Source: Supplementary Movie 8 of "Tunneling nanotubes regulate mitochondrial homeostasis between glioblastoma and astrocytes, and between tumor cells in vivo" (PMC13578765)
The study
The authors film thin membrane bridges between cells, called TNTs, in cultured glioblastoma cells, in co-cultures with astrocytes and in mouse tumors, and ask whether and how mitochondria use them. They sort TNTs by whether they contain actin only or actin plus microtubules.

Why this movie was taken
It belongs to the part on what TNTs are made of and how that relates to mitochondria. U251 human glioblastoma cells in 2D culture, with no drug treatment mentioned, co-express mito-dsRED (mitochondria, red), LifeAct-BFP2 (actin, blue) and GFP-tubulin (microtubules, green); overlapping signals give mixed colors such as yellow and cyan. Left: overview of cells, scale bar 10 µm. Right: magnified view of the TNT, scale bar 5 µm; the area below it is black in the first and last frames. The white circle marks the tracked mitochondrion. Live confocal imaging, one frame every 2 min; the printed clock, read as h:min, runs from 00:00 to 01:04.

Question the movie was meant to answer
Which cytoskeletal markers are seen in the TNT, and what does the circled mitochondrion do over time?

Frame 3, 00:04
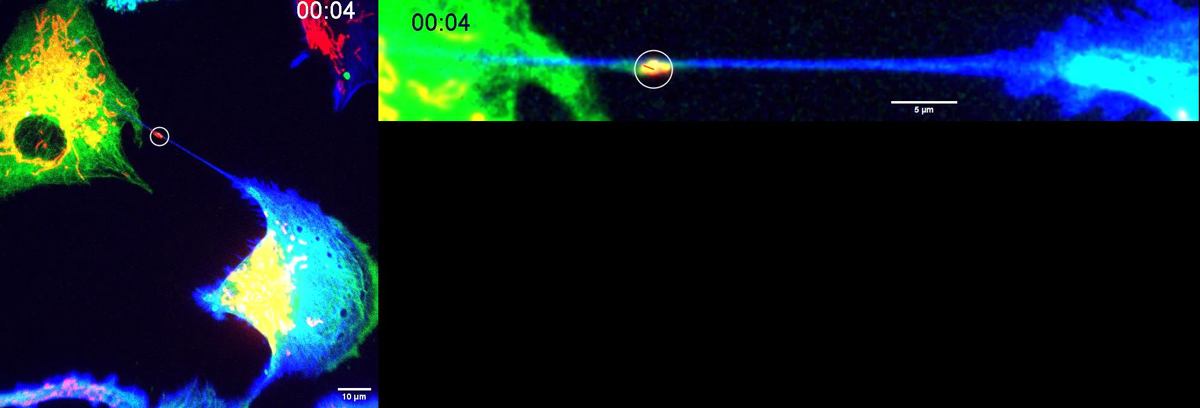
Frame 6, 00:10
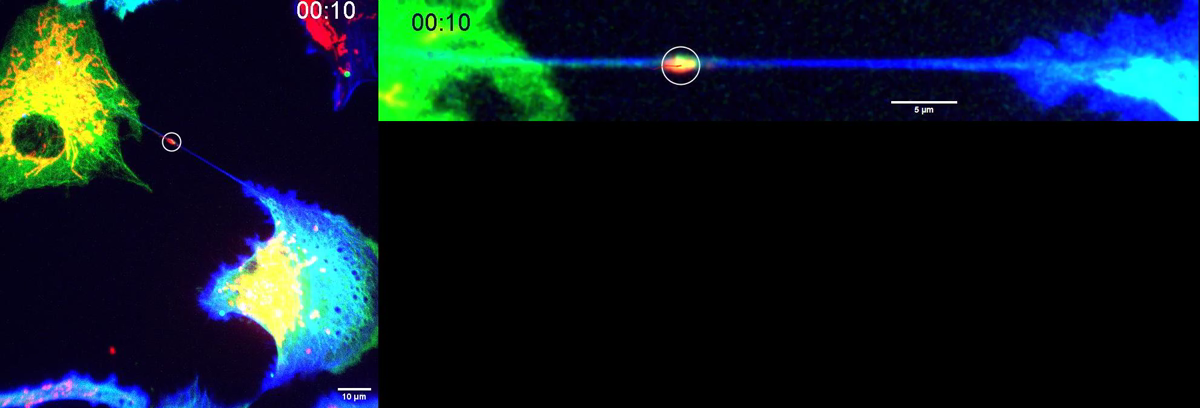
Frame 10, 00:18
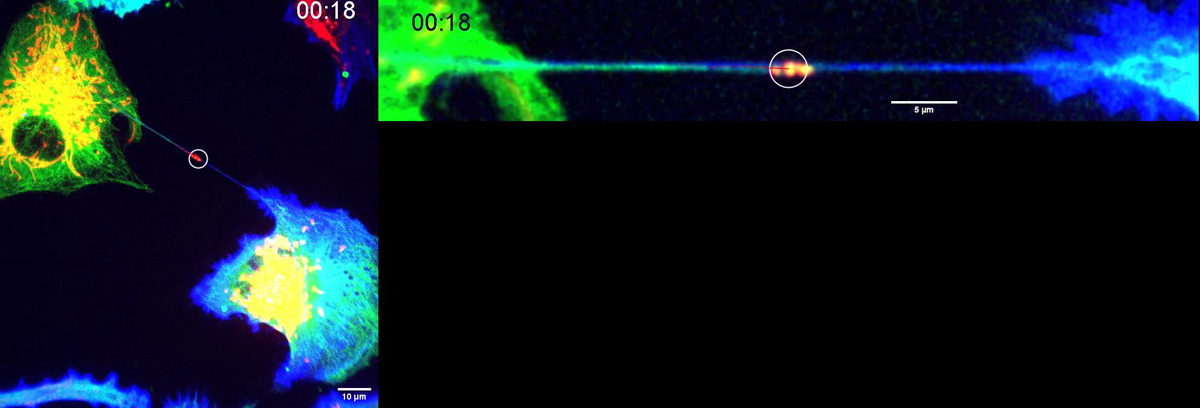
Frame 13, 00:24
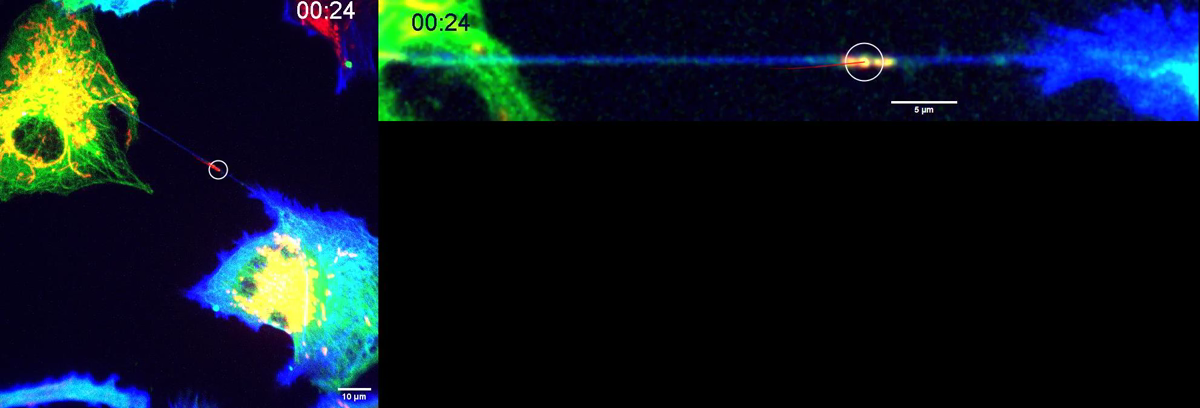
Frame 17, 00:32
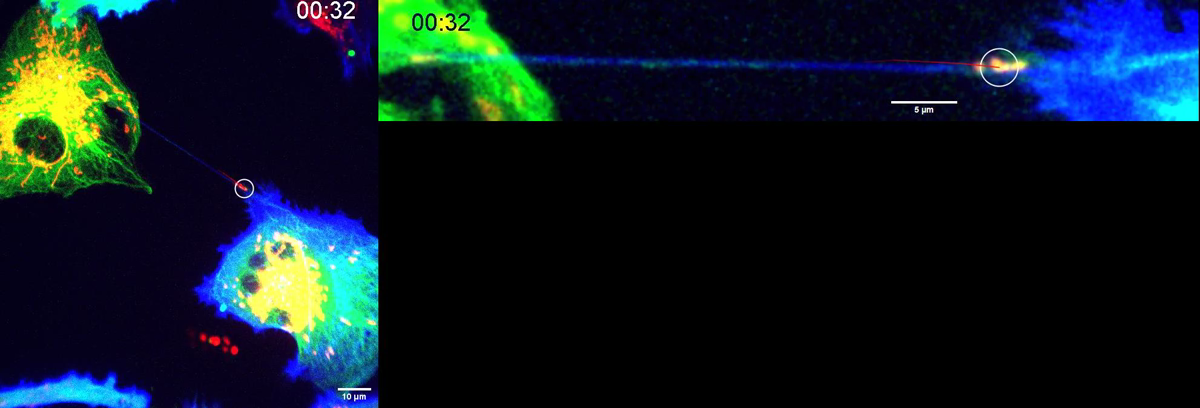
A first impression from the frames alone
One TNT changes its apparent class over time: LifeAct persists while the tubulin span breaks, re-forms and clears. Seen: LifeAct spans the bridge in every frame. GFP-tubulin opens a mid-bridge gap at about 00:06-00:14, is continuous at 00:16-00:18, breaks behind the mitochondrion from 00:30, and later is mostly limited to the two ends. Inference: 'actin only' and 'actin plus microtubule' may be states of one bridge and not fixed types, with microtubules from both cells probing the tube. The break opening just behind the passing cargo could be coincidence, or the cargo could disturb or use up its track.

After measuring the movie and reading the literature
Microtubule signal comes and goes inside one bridge
In one actin bridge between two glioblastoma cells, the microtubule signal filled the bridge, nearly vanished from the middle, filled it again, then mostly withdrew towards the two ends, while the actin line stayed unbroken for the whole hour.

This is one bridge, and what is seen is a change in signal; its cause is not tested. The bridge carries a continuous LifeAct line for the whole hour, but its GFP-tubulin changes. At the start tubulin spans the bridge. At 00:06 the middle nearly empties: tubulin falls to a few grey levels while LifeAct in the same place is near 200 or above. The gap is about 5 µm and reaches about 11 µm by 00:10. Its donor-side edge then advances towards the recipient, and by 00:16 the bridge is filled again. From 00:30 the middle empties a second time, but not for good: tubulin returns on the donor side for single frames at 00:32 and 00:48, and a short tongue of tubulin keeps appearing at the recipient end.

Bleaching does not reverse, and cell GFP fell only about a fifth between frames 3 and 33. LifeAct dims strongly but does not jump when tubulin does. The cells were taken as z-stacks, and green shows no video-block pattern. The left panel of frame 25 is a stray near-copy of frame 17; the measured strip is not repeated.

Three results count against the stronger claim. In none of 33 frames was the whole bridge free of tubulin. Parts of the gaps stayed slightly above threshold, and the black background is clipped, so a lone microtubule could remain. And the actin-based bridge in Movie 7 gained no visible tubulin in 31 frames. Movie 11 shows tubulin fading and rising again, but its LifeAct is too bleached to show that the same bridge persisted. Switching is therefore not shown to be general.

The simplest reading is ordinary microtubule growth and shrinkage inside an actin tube, probably from both cells. The fastest edge movement, about 8.6 µm in 2 min, is within the speed of EB3 comets in PC12 nanotubes. Sliding cannot be excluded without plus-end markers. The cargo idea fails on position: the first gap opened ahead of the mitochondrion, and the later break began far behind it and partly closed 2 min later.

The paper labels this bridge microtubule-based. I found no mention of class change in the passages read or the review file; main figure images were unavailable. A 2026 preprint already reports dynamic microtubules from both cells in nanotubes. What is left as new is a time course of one bridge losing and regaining mid-bridge tubulin, with a caution for snapshot scoring.

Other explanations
1. Bleaching or display threshold (about 10% as full explanation; likely contributes to the late state). FOR: GFP lost about 20% and LifeAct on the bridge about 70%. AGAINST: the first gap refills by 00:16; returns at 00:32 and 00:48.
2. A thin continuous microtubule remaining in the gaps (about 30%, not exclusive). FOR: residue above threshold at 00:08 and 00:12 and in some late bins. It would leave a change in microtubule number but remove the class switch. Not excluded without raw data.
3. Focus or drift (about 5%). AGAINST: z-stacks averaging about 7 µm; LifeAct in the first gap is high and its width 7-10 px. Channel-specific focus offset is not excluded.
4. Compression (below 5%). Some gap ends look sharp, but no block-period signal.
5. Cargo disturbs or uses up its track (about 5%). AGAINST: the first gap opens AHEAD of the mitochondrion (x 288; gap from 352); tubulin is present behind it in all measured bins at 00:16-00:28; the rear gap begins about 20 µm behind it and partly closes by 00:32. One passage only.
6. Sliding of a microtubule or of neighbouring thin tubes in a bundle (about 15%). Cannot be separated here.

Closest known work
PMC13232226 (passages opened; 2026 preprint), the nearest: TNTs 'likely initially actin based' are 'permeated by dynamic, opposite-polarity microtubules' from both cells; microtubule ends in tomograms; EB1 comets in US3-induced HeLa TNTs. Same: dynamic microtubules in an actin tube. Left as new: a time course of one bridge whose mid-bridge tubulin is lost and regained, with a mitochondrion passing.
PMC4572865 (passages opened): EB3 comets at 0.22 µm/s enter TNTs from UV-treated PC12 cells; continuous microtubules; treated as a separate TNT type. Differs: one-sided, no loss described in the passages read.
PMC11011538 (passages opened): B-lymphoma TNTs, 30% actin only and 70% with microtubules, which improve lifetime. Differs: two types, no switching in the passages read.
PMC6244236 (keyword search inside it; nothing on time course found).
PMC9806176, PMC7226329 and PMC6888727: search results only, not opened.

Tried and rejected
Bleaching, focus, codec blocks and repeated right-hand frames were checked and do not explain the reversals. Cargo-caused breakage was rejected on timing and position in one passage. My first threshold was inflated by the drawn circle and replaced in a check. Green under the mitochondrion was excluded because overlap and bleed-through cannot be separated. Movie 11 as a clean repeat was rejected. A claim that the whole bridge becomes actin-only was dropped: 0 of 33 frames.

